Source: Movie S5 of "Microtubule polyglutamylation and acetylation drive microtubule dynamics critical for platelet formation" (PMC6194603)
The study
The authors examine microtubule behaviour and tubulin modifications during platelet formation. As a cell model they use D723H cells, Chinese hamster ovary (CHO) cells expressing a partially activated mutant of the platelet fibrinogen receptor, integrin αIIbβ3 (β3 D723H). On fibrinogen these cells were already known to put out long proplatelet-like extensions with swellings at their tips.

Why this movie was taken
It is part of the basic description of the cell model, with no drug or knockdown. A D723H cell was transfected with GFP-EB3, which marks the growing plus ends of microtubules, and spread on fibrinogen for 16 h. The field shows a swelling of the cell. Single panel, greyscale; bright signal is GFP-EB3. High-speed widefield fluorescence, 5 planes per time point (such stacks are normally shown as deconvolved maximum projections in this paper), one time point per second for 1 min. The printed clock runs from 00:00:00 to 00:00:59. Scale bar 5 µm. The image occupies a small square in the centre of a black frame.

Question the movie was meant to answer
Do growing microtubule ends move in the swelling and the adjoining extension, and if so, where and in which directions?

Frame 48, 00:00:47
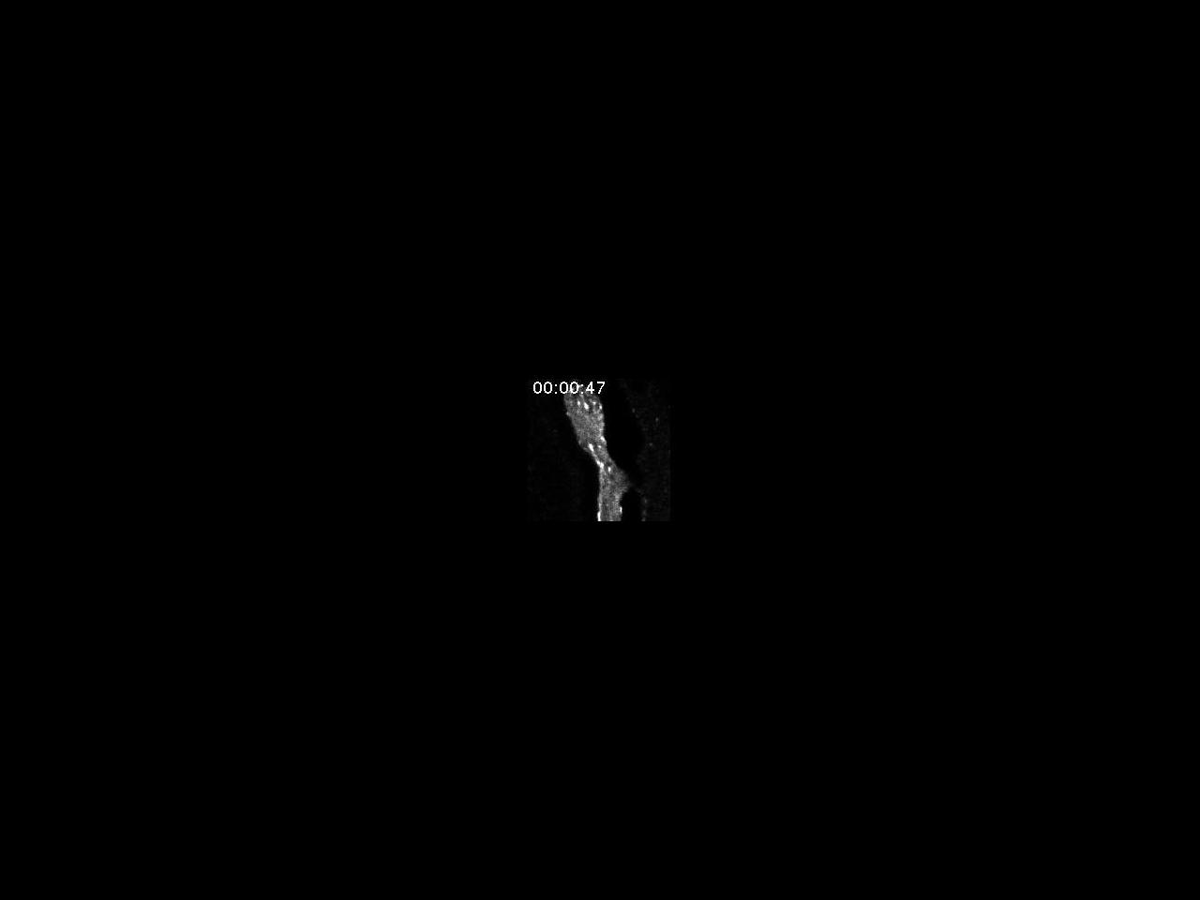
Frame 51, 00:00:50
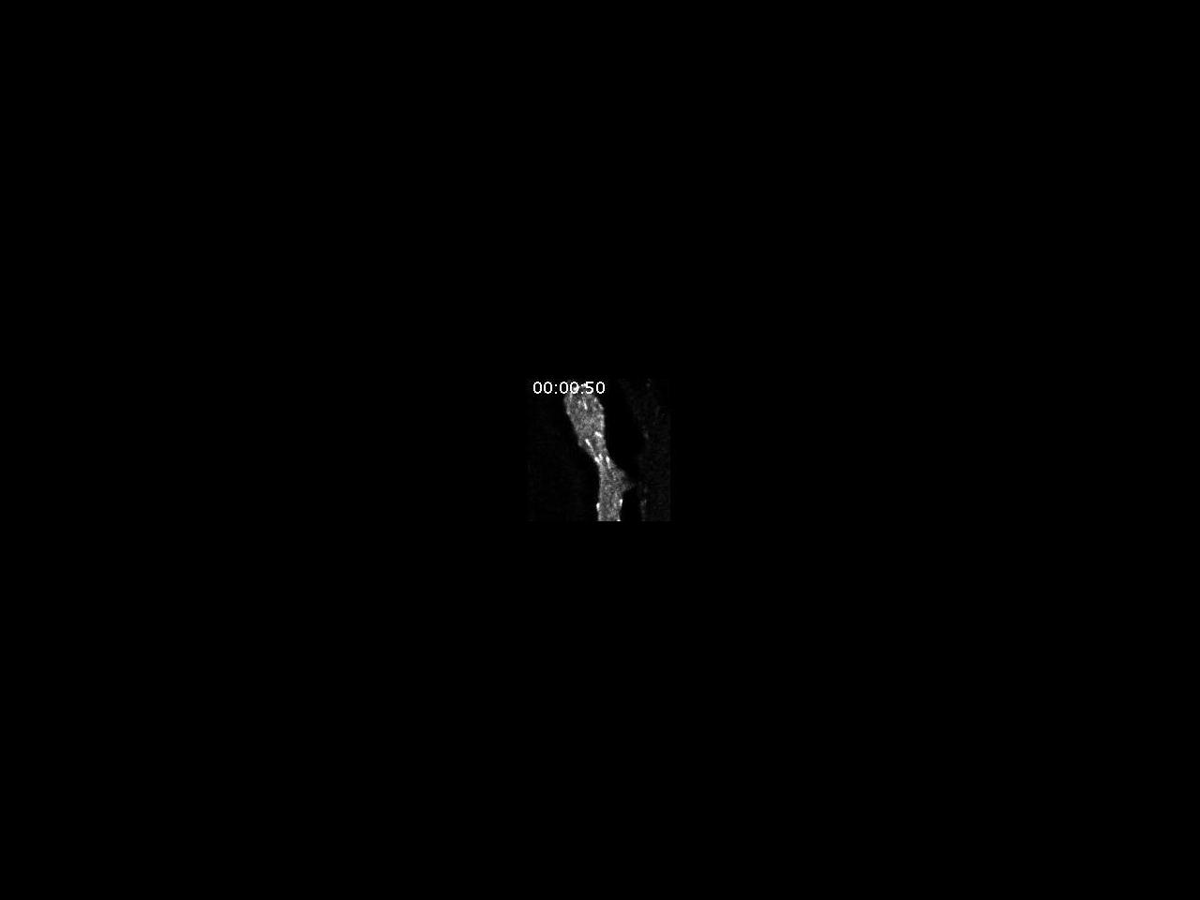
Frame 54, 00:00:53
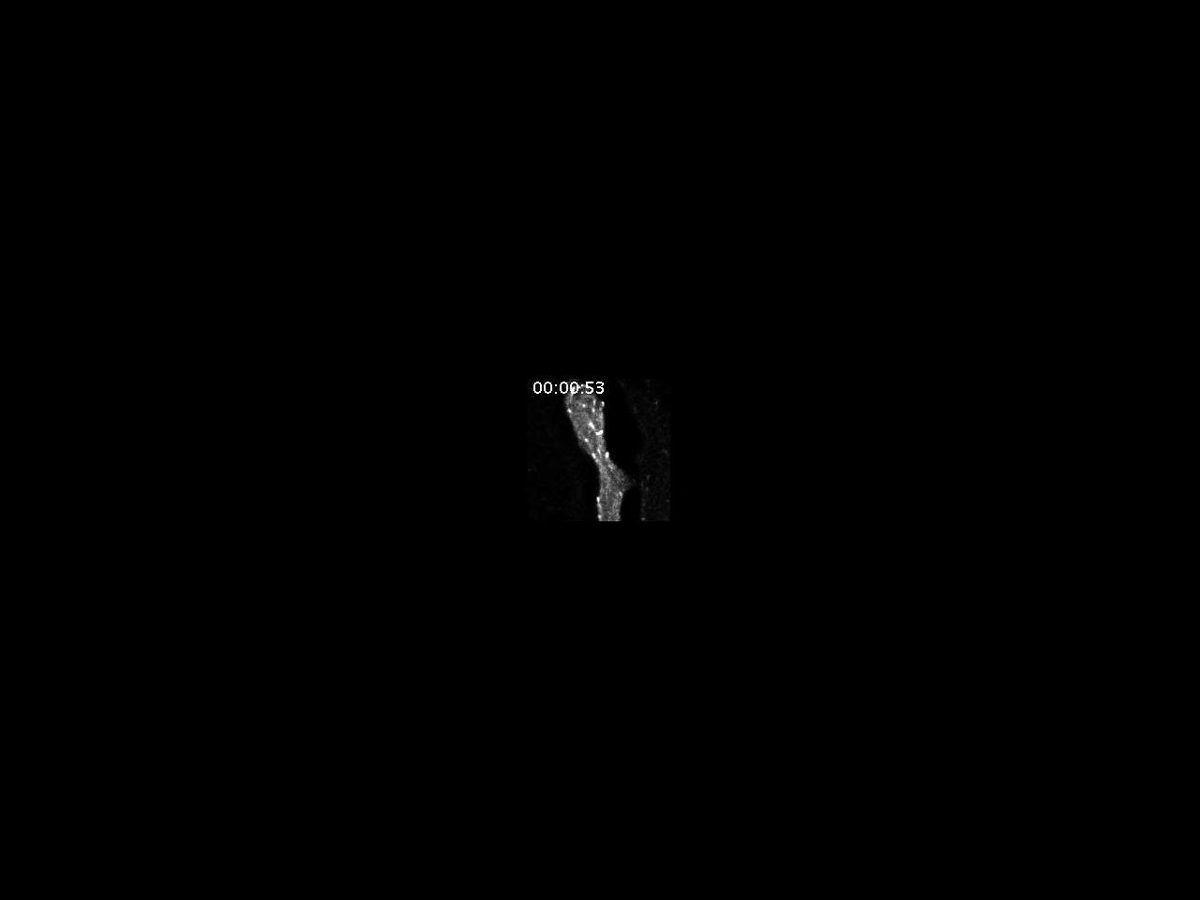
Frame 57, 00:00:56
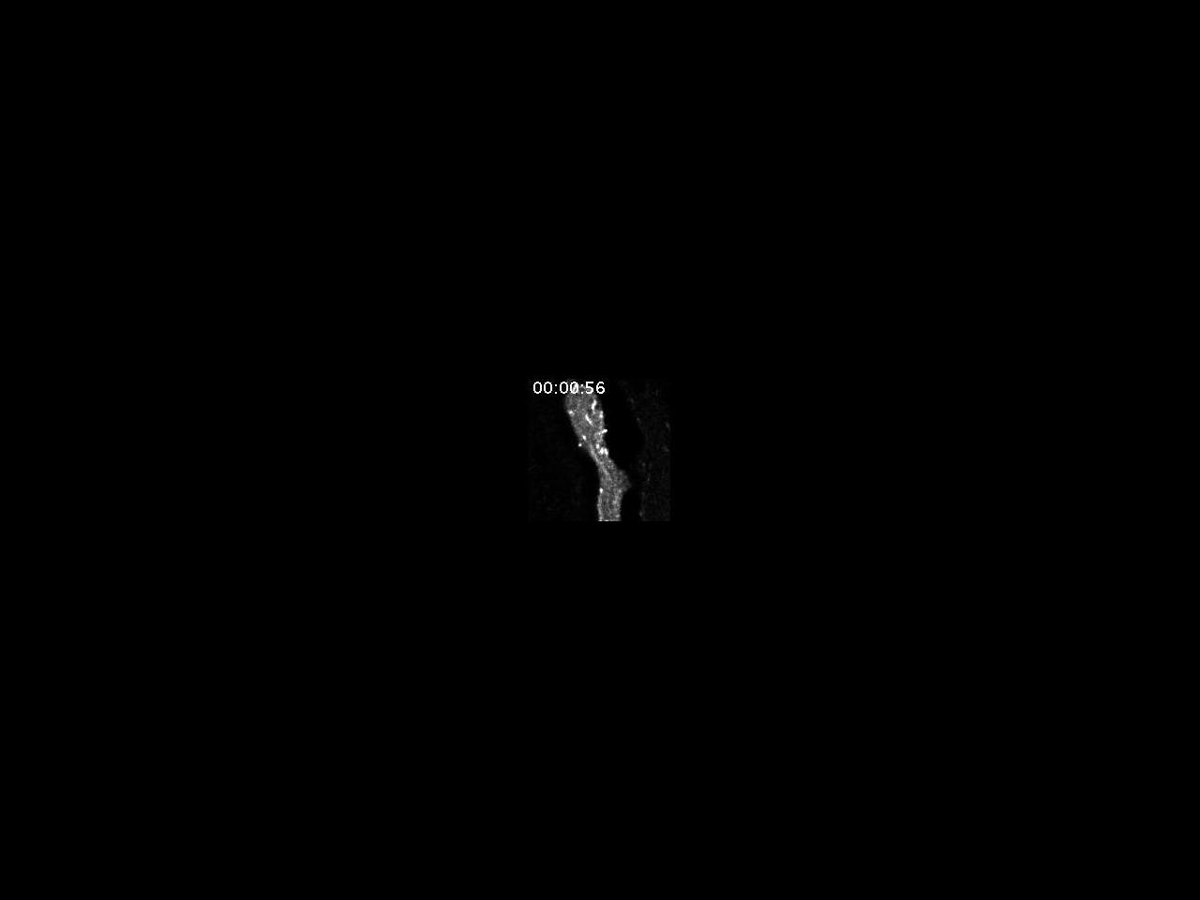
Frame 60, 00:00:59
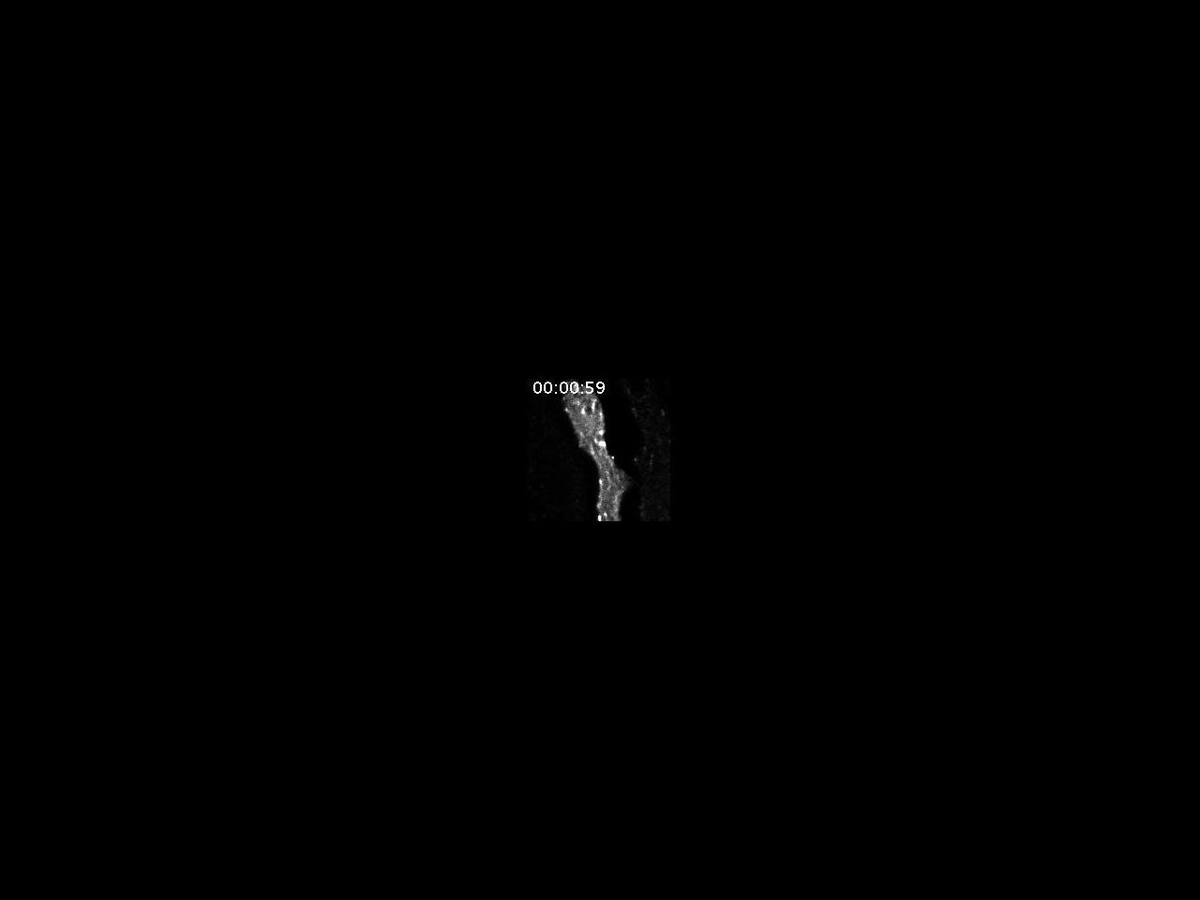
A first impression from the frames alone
A crosswise plus end pushes out a short protrusion, which collapses while an EB3 spot remains inside. Frames: an end lying crosswise reaches the margin by 53 s. Its EB3 signal extends roughly 0.2 µm beyond the edge at 55-57 s. At 59 s the protrusion is gone and a compact EB3 spot lies just inside. Knowledge: EB3 is lost when growth stops, so a surviving spot argues against simple depolymerisation if it is the same end. Inference: membrane tension may have pushed or buckled a growing microtubule back. This near-perpendicular, brief event differs from the tangential travelling bumps and could give a limit on the force one end can sustain.

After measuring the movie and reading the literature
A microtubule tip briefly pokes the cell edge
In one platelet-like swelling, the growing end of a microtubule ran crosswise into the cell edge and a tiny bump appeared there for about three seconds; the bump then sank back while end-marker signal stayed just inside, but that signal may belong to a second microtubule end, so why the bump collapsed cannot be told.

What is missing comes first: the movie has no membrane or microtubule-lattice label and ends one second after the collapse, so neither the cause of the bump nor the fate of the end can be tested. The extra test I could run, one spot or two along the axis, went against a single end moving back.

The sight itself is real. Most growing ends in this narrow sac run lengthwise; one lies across it and meets the side wall. Between 52 and 56 s its leading edge moves outward at about 1.2 px/s, slower than the movie median of 2.07 px/s, stalls at 57 s and comes back. The outline moves out locally by up to 3.8 px, against noise of 0.5 px. Because outline and EB3 share one channel, blur inflates this; 2-4 px is fair. At 59 s the bump is nearly gone and an EB3 spot lies just inside.

Is it the same end? For: EB3 in the bump falls (198 to 44) as EB3 inside rises (164 to 224), and the spot turns toward the wall's direction. Against: a bead was already inside at 56 s; the outer spot fades in place while the inner one stays put; total EB3 falls by a third; and 3.5% of bump-free places show as large a rise. I now favour two ends (45%) over one end pushed back (28%). Buckling, tension and a force limit are not shown.

Counts: of 15 bumps on this margin, all carry bright EB3, which is partly circular; 1 of 15 has a resolved crosswise approach, and 1 more, at 36-38 s, shows a similar exchange of signal, also with an inside spot present beforehand. All are in one cell. The other movies opened cannot test it. Length is uncertain twofold, as movie and Fig 1d bars disagree.

The paper says comets enter swellings and turn. Fig 1d shows this event as an unlabelled spur. Fig S1C shows actin spikes on another swelling, which keeps an actin rival alive.

Brief end-driven membrane deformations that retract are known from a purified system, and EB3-tipped surface protrusions from toxin-treated cells. What is left is one undrugged example in a proplatelet-like swelling: a modest new case of a known kind. Fast imaging of lattice, EB3 and membrane together would decide its fate.

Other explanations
1. One end, pushed back or turned along the margin while still growing (the first reader's inference). For: leading edge moves back; inside signal rises as bump signal falls; the spot turns from about 20° to about 75°. Against: outer spot fades in place rather than travelling, bead already inside at 56 s, total EB3 falls, inside rise only at the 3.5% level. About 28%.
2. One end that stopped growing and shrank with EB3 not yet lost. For: total EB3 declines; backward 0.12 or 0.24 µm/s is possible. Against: inside spot brightens. About 12%.
3. Actin spike or ruffle entered by an end, or tilt in depth hidden by the projection. For: Fig S1C shows thin Lifeact spikes on another swelling at 10-25 min. Against: EB3 is in the bump from its start; the 0.3 µm bump is short and brief. About 15%.
4. Drift, noise or bad frame: excluded, since nearby outline rows stay mostly within about 1 px.

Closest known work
Nearest: PMC7090928 (opened). With purified parts and EB3, growing ends make short membrane deformations that retract 'either because a MT depolymerized or because the membrane detached from the growing MT tip', said to resemble earlier work in cells. Same: brief end-driven deformation and its retraction. Different: vesicles and ER, not the plasma membrane.
PMC2757728 (opened): EB3-GFP comets fade at the cortex in control epithelial cells, but cross it and form initial protrusions after an actin-modifying toxin. Same: EB3-tipped plasma membrane protrusions. Different: toxin, long-lived protrusions.
Left as new: an undrugged example in a proplatelet-like swelling, 1 clear event.
PMC6194603 (source, opened). PMC7589885 (opened): same cell model; no match for EB3, comet or buckling. Abstracts only: PMC5652735, PMC8606533 and PMC4829430.

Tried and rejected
EB3 conservation as proof of one surviving end: rejected; totals fall and the empty box varies (mean 1985, SD 462). Inside rise as a mark of head-on events: not specific; other bumps, such as 54-55 s (98 to 200, with neighbouring comets passing), rise too. Turning along the margin: the spot's angle changes, but a bead beside a fading tip would look the same. Origin of the crosswise end: at 52 s it appears where another comet had passed at 49-51 s and heads the other way; branching or a following end cannot be separated. Scale from power spectrum and comet width: undecided. Force limit: rejected, as free length, tension and scale are unknown. Ten literature searches returned no report of this event in proplatelets or platelets; the search covers titles and abstracts only.

